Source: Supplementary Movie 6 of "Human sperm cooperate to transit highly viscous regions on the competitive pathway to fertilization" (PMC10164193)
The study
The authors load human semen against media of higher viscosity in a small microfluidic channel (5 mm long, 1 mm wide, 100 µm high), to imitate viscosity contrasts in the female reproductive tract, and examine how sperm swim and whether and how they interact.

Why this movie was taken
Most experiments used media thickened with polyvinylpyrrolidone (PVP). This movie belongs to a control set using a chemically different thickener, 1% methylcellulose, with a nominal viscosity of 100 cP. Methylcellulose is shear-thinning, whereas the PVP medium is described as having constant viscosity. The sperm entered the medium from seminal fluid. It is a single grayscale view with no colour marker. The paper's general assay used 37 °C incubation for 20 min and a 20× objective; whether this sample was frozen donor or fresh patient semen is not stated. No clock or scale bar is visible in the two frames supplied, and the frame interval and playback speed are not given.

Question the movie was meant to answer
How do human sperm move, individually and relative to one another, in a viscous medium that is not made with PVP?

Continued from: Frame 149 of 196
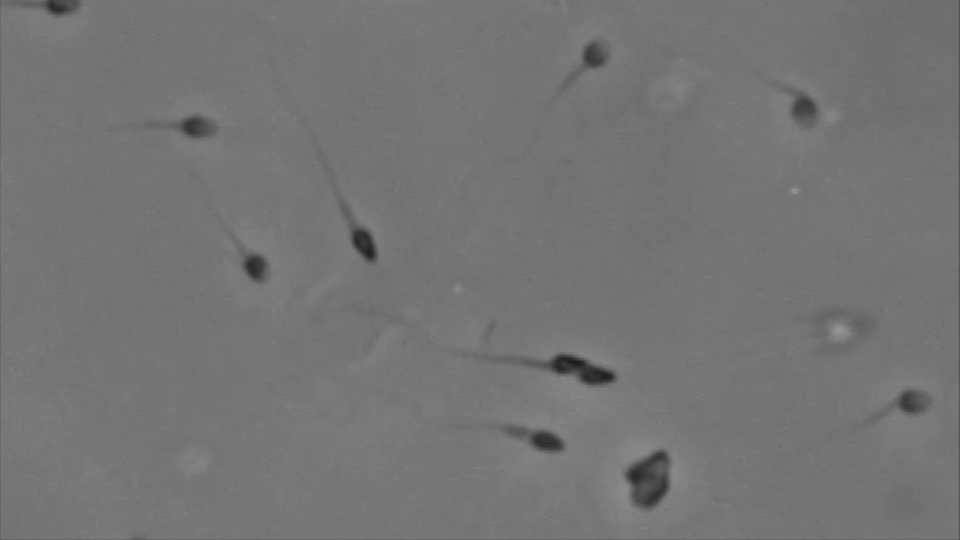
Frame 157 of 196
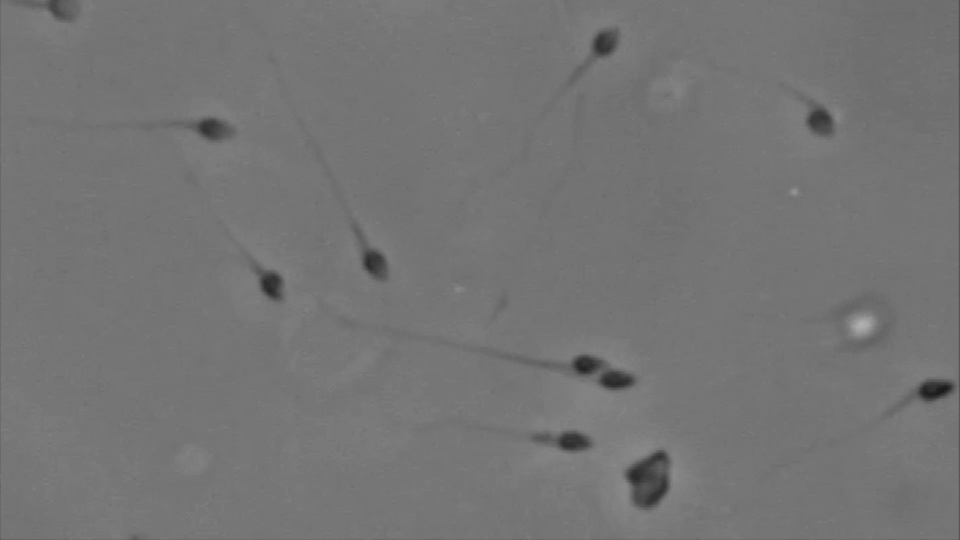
The established pair swims through another beat without releasing. Its flagella first arch behind the heads, then the bend runs tailward and leaves one long, nearly straight line. The heads advance a little over half a head length, within the range of neighbouring singles and about three-quarters as far as the sperm below, so pairing again brings no speed gain. The step between the heads becomes clearer while their centres barely separate, and a faint second band begins to show beside the rear head, leading to the front one. A shared roll that swings the front sperm's neck into view would produce both; loss of adhesion would not. The pale ring near the tail tips keeps drifting past at its own pace, as an out-of-focus sperm would.

The short rod moves away from the pair's flagella along its own axis, at a pace similar to a sperm's. A faint filament lies well ahead of it, behind the far-side single, but no visible link joins the two.

Singles still roll independently: the one behind the pair broadens while the one ahead narrows.

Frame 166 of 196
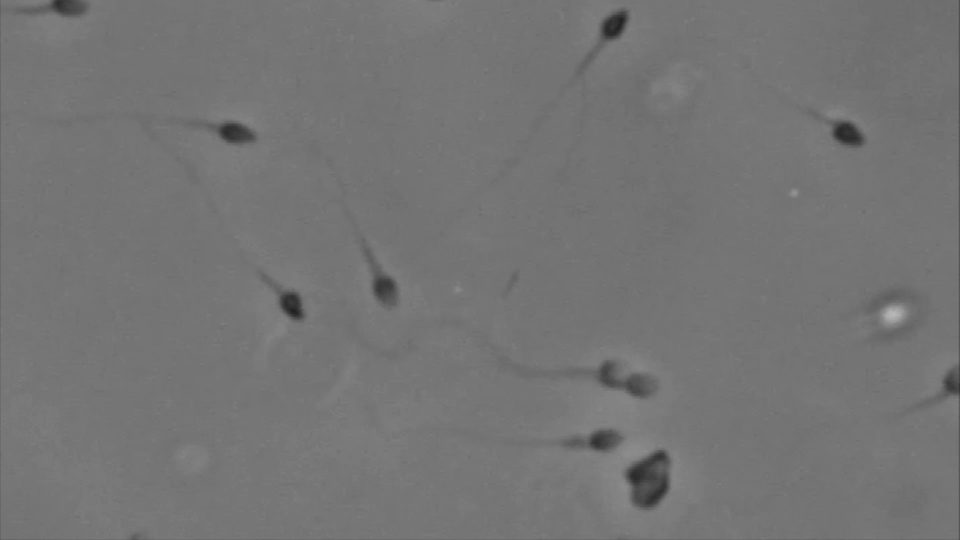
The paired sperm now roll together again: both heads turn from narrow and dark to broad and pale, the rear one slightly first, while keeping their tandem spacing apart from a slight, brief widening. A far-side single narrows over the same period, so a focus change across the field cannot explain it. The roll brings the front sperm's midpiece into view: a second band runs from the front head along the side of the rear head and merges with the rear tail (157-162). The pair therefore appears to be two sperm with separate necks whose flagella lie together behind, which argues against a single two-headed cell. Farther back, the nearly straight flagella develop a bend that runs tailward and leaves a deep S, still as one line, although the tips are faint.

The pair gains about two-thirds of a head length, roughly three-quarters as far as the sperm below. Nearby, two singles' tails cross while their heads move apart, again without capture.

The short rod keeps moving away from the pair along its own axis, at a sperm-like pace, so it is motile in its own right rather than passive debris. A bright, blurred body also advances steadily, probably a sperm swimming at another depth.

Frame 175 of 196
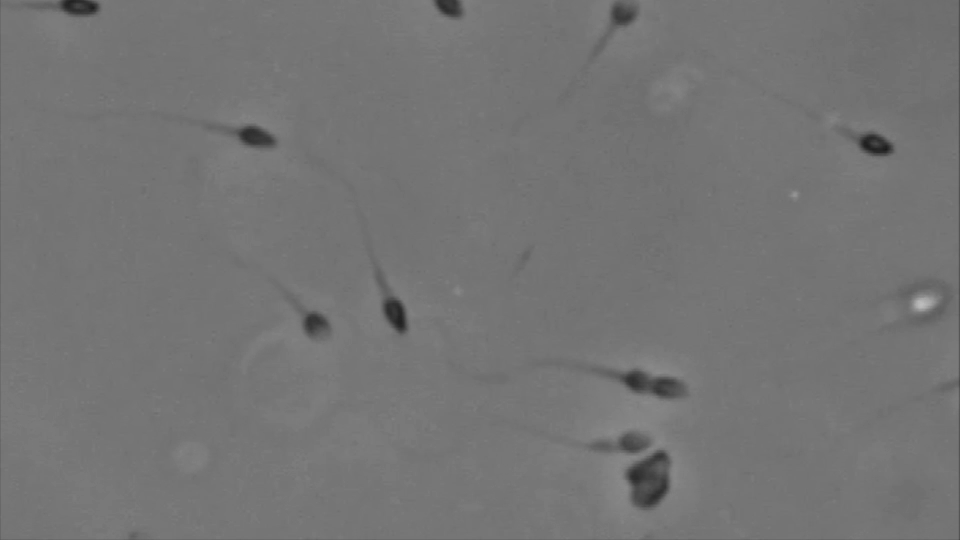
The paired sperm roll again as one body: both heads are still broad and pale early in the interval, then turn narrow and dark at about the same time and keep their tandem spacing. The sperm below does the opposite, narrowing to broad, so a focus change cannot explain it. Together with the earlier broadening, this makes a shared but intermittent roll more convincing. The flagella nearly regain their starting S after about seven frames, then a new arch forms behind the heads while the older bend moves tailward. The front sperm's midpiece is hidden again behind or against the rear head, and the tails look like one line.

The pair gains slightly less than one head length, about the same as the sperm below, which skirts a stationary debris clump without sticking or visibly slowing.

Two singles on the near side draw together while rolling out of phase, one broadening as the other narrows, so they are close but uncoupled. The tails that crossed earlier no longer visibly overlap, consistent with another encounter without capture.

A faint filament now trails the blurred body, supporting its identity as an out-of-focus sperm.

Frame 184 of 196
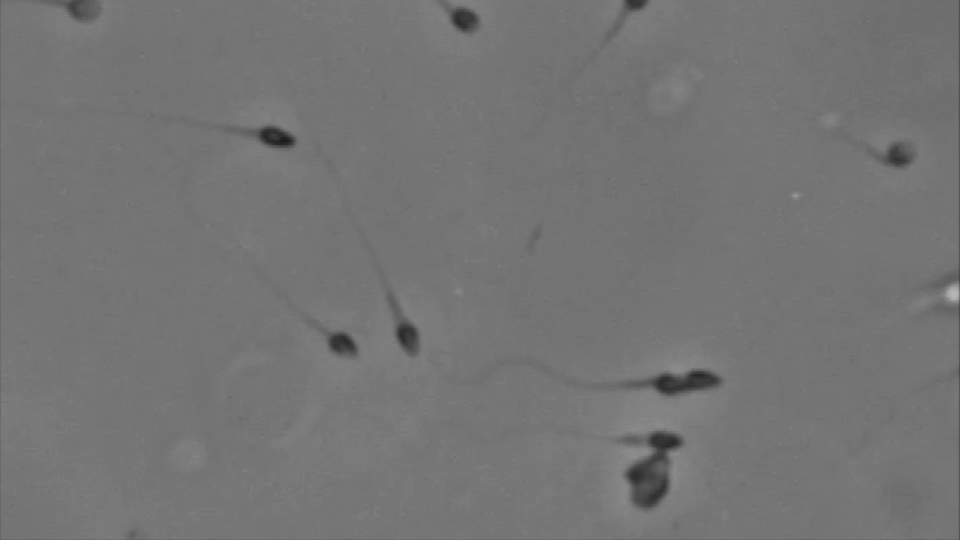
The paired sperm complete another beat as one unit. A bend forms behind the heads and runs tailward, and the flagella come close to their starting curve after about eight frames. They then form a long, continuous S with a fairly straight proximal part, still visible as a single line, which favours closely matched beating without excluding overlap.

The heads become narrow and dark, come into line, then the front head steps to the opposite side while their centres barely separate. A staggered pair turning over as one rigid body would pass through just this edge-on, in-line view, so a shared roll explains the change without needing the junction to bend, though a slight pivot remains possible. The pair and the sperm below both advance slightly less than one head length, so pairing still brings no speed gain.

The sperm below rolls from broad to narrow while passing against the debris clump, neither sticking nor visibly slowing. The two near-side singles keep converging but still roll out of phase.

The short rod continues along its own axis, well clear of the pair and of the far-side single now leaving view. It may be a motile bacterium or part of an otherwise unfocused sperm.

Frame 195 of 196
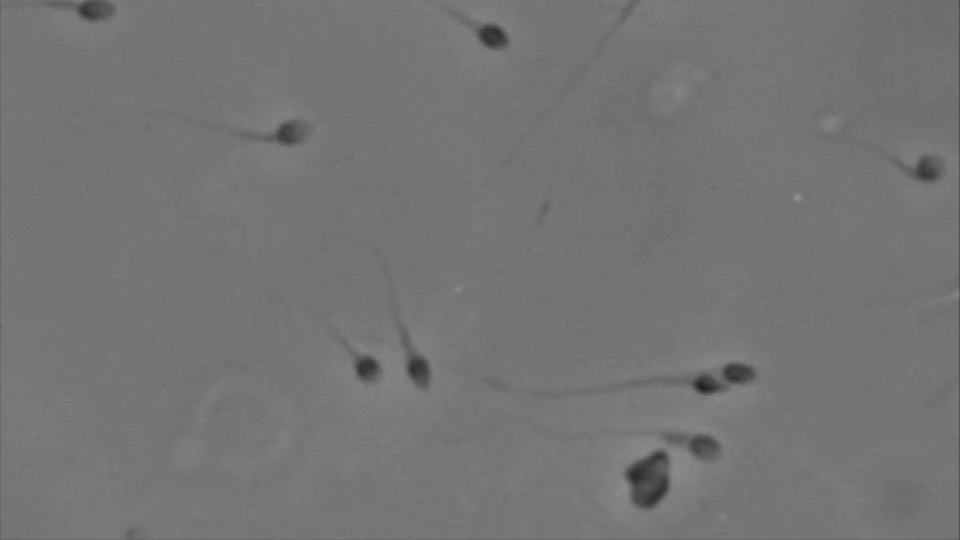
The paired sperm end the movie still swimming as one unit. They advance about one head length, nearly matching the sperm below, so there is still no clear speed gain. The deep S in their flagella moves tailward and flattens into a long, shallow curve that stays a single line behind the heads. Both heads stay narrow and dark until late, then pale together as the front one broadens and a thin light gap appears between them. The front head now lies clearly on the other side of the line of travel, with nearly the same spacing between centres, so the pair has probably turned about half over since its last broad view; the movie stops too soon to exclude release.

The sperm below rolls from narrow to broad and clears the debris clump without sticking. The two near-side singles close further but do not lock.

This pair shows that lasting coupling can occur without PVP, probably through head adhesion, flow-aligned flagella or both. Methylcellulose is also weakly elastic (PMC6197292), and elasticity alone promotes grouping in bovine sperm (PMC5466690), so viscosity need not be the cause. Because the pair was already formed at the start, the movie does not show how coupling began or that methylcellulose caused it.

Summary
Human sperm push themselves through methylcellulose with dynein-driven bends that travel toward the tail tip, gaining less than a head length per beat because drag dominates. Proximal flagella often stay fairly straight while deeper bends form behind, as known for viscous media (PMC10063217). The frame interval is unknown and nearly half the frames are repeats, so times are frame numbers.

Two sperm, already close at frame 1, keep their head spacing through frame 195 (varying by about 4%). Their heads rock by about 7° either way, once every 7–8 frames, which is only about four distinct images per beat. They pale and darken together (26–52, 157–195). When the heads turn broad, the front sperm's midpiece shows beside the rear head before merging with the rear tail (1–6, 41–46, 157–162), on one side or the other, as a pair turning over together would show. Behind that the flagella form one line. A single and a bent-necked sperm meet at 96 and separate by 120; other crossings also end without capture. The pair stays within the singles' speed range; the sperm below travels about 10% farther over 89–195 and about 23% farther over the whole movie.

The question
The movie answers this partly. Individually, sperm advance steadily along straight or gently curving paths, rolling out of step with their neighbours. Relative to one another, most stay independent, and meetings are brief (96–120). One pair moves as a unit throughout (1, 89, 120, 157, 195), so persistent coupled swimming can occur without PVP. In another methylcellulose movie of this set, two side-by-side heads also travel together with two separately visible proximal tails. Three limits remain. The pair formed before the movie began. Its distal flagella never separate, so matched beating is inferred, and a fused abnormal cell, though less likely given two necks, is not excluded. There is no low-viscosity comparison, and methylcellulose is weakly elastic as well as viscous (PMC6197292). Elasticity groups bovine sperm where PVP does not (PMC5466690), so the physical cause is untested.

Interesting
1. The pair rolls more slowly and less regularly than the singles. Several singles turn edge-on about every 19–29 frames, whereas the pair is clearly broad only near 1–9, 44 and 164. Two locked cells carry more rotational drag, and their rolling torques may not add; a nearby wall could also hold them flat, and some human sperm stop rotating in viscous medium (PMC10729817). I am moderately sure of the difference, not its cause. Multi-plane imaging of pairs and singles, with midpiece dye, would test it.

2. The pair turns until nearly parallel with the sperm below, and their lateral gap shrinks, then roughly holds (89–195). Flow coupling or wall guidance could align neighbours without contact, but coincidence is possible; confidence is low. Tracking many pairs against randomly matched tracks, with flow-tracer beads, would test it.

3. The bent-necked sperm swims at least as fast as the single beside it, its lobe hidden and revealed as it turns. Viscous loading may lessen the cost of this defect, or the bend may be mild. I am moderately sure of the bend, but not of its effect. Comparing bent and normal sperm at several viscosities, with midpiece staining, would test both.

